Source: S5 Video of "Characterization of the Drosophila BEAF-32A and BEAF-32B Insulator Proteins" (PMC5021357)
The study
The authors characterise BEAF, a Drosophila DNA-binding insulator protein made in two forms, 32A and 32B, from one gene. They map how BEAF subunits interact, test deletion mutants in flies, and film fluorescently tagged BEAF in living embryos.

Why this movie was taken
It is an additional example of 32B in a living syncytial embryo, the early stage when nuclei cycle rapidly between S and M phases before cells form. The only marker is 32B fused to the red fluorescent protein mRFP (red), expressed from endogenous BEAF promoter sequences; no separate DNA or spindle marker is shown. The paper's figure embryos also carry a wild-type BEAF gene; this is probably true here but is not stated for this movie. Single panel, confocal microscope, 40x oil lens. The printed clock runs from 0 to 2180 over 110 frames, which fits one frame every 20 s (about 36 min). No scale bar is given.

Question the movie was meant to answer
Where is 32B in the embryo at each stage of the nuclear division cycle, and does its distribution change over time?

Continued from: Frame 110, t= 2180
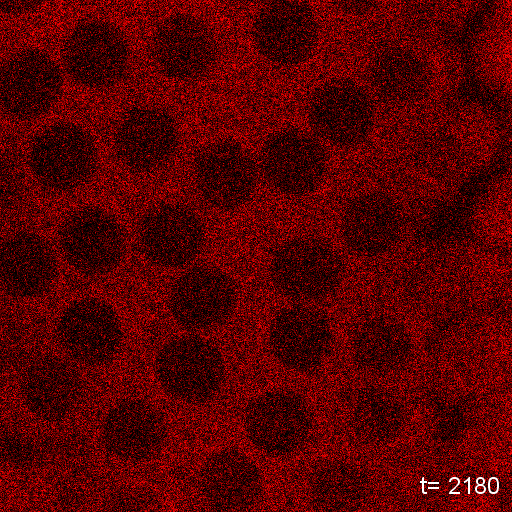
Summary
The Drosophila syncytial embryo keeps most 32B-mRFP in the shared cytoplasm during interphase, when nuclear envelopes, inferred from exclusion, hold it out. The first nuclei flood with 32B at t= 60–100, as expected when mitosis makes envelopes permeable. From t= 120 spindle regions hold more 32B than the cytoplasm; they taper by t= 180, stretch into streaks by t= 340, and release it by about t= 440.

About a dozen nuclei reappear as 32B-poor bodies from t= 480 to 540 and swell by more than half in diameter, probably by importing other proteins, until t= 1200. They flood at t= 1220–1240, accumulate 32B from t= 1260, elongate at t= 1500–1600 and disperse it by t= 1640. About two dozen smaller nuclei emerge from t= 1700, consistent with a doubling, and still exclude 32B at t= 2180. This redistribution needs no new synthesis: existing protein could shuttle as barriers open, retention forms and is lost, and envelopes reseal. The array also shifts unevenly, so the cytoplasm deforms after each mitosis. Nuclear spacing and slow mitoses suggest cycles 11, 12 and 13 in a cool embryo, without proving it.

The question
In interphase (t= 000, 740, 1840, 2180) 32B is mainly cytoplasmic. At mitotic entry (t= 100, 1240) it equalises with the nuclear space. It then concentrates in spindle regions (t= 120–340, 1260–1600) and disperses at exit (t= 440, 1640). The movie answers this clearly for bulk protein, since two mitoses repeat the course.

It answers only partly for chromatin: without DNA, envelope or spindle markers, stages are inferred, and weakly bound or sparse 32B could be hidden. Over time, distribution changes with the cycle, but no progressive nuclear build-up appears: equally large nuclei exclude 32B equally in the last two interphases. In a companion embryo followed for longer, 32B exclusion fades during the next-to-last interphase, and nuclei become 32B-rich in the final long one. This recording ends before that could be tested here.

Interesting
First, spindle regions hold about 1.2 to 1.5 times the cytoplasmic 32B, so something retains it beyond opening of the envelope. It could bind spindle components or be confined with other soluble proteins. Enrichment is certain, the mechanism is not. Film 32B beside mRFP alone, tubulin and histone markers, and measure exchange by FRAP.

Second, a DNA-binding protein stays out of nuclei for about 740 s. Import could be weak, masked or outpaced by export, or the tag or untagged BEAF could interfere. Exclusion is clear, its cause unknown; its later loss in the companion embryo suggests developmental control rather than a permanent block by the tag. Test BEAF-null embryos, another tag, added nuclear localisation signals and export inhibition.

Third, nuclei toward the ends of the field flood ahead of central ones at t= 1220, and accumulate earlier at t= 1260; the first flooding is staggered too, from t= 060 to 100. This could reflect mitotic waves, which Cdk1 activity drives in fly embryos. Confidence is moderate, because depth varies. Image whole embryos in three dimensions with a Cdk1 sensor and envelope marker.

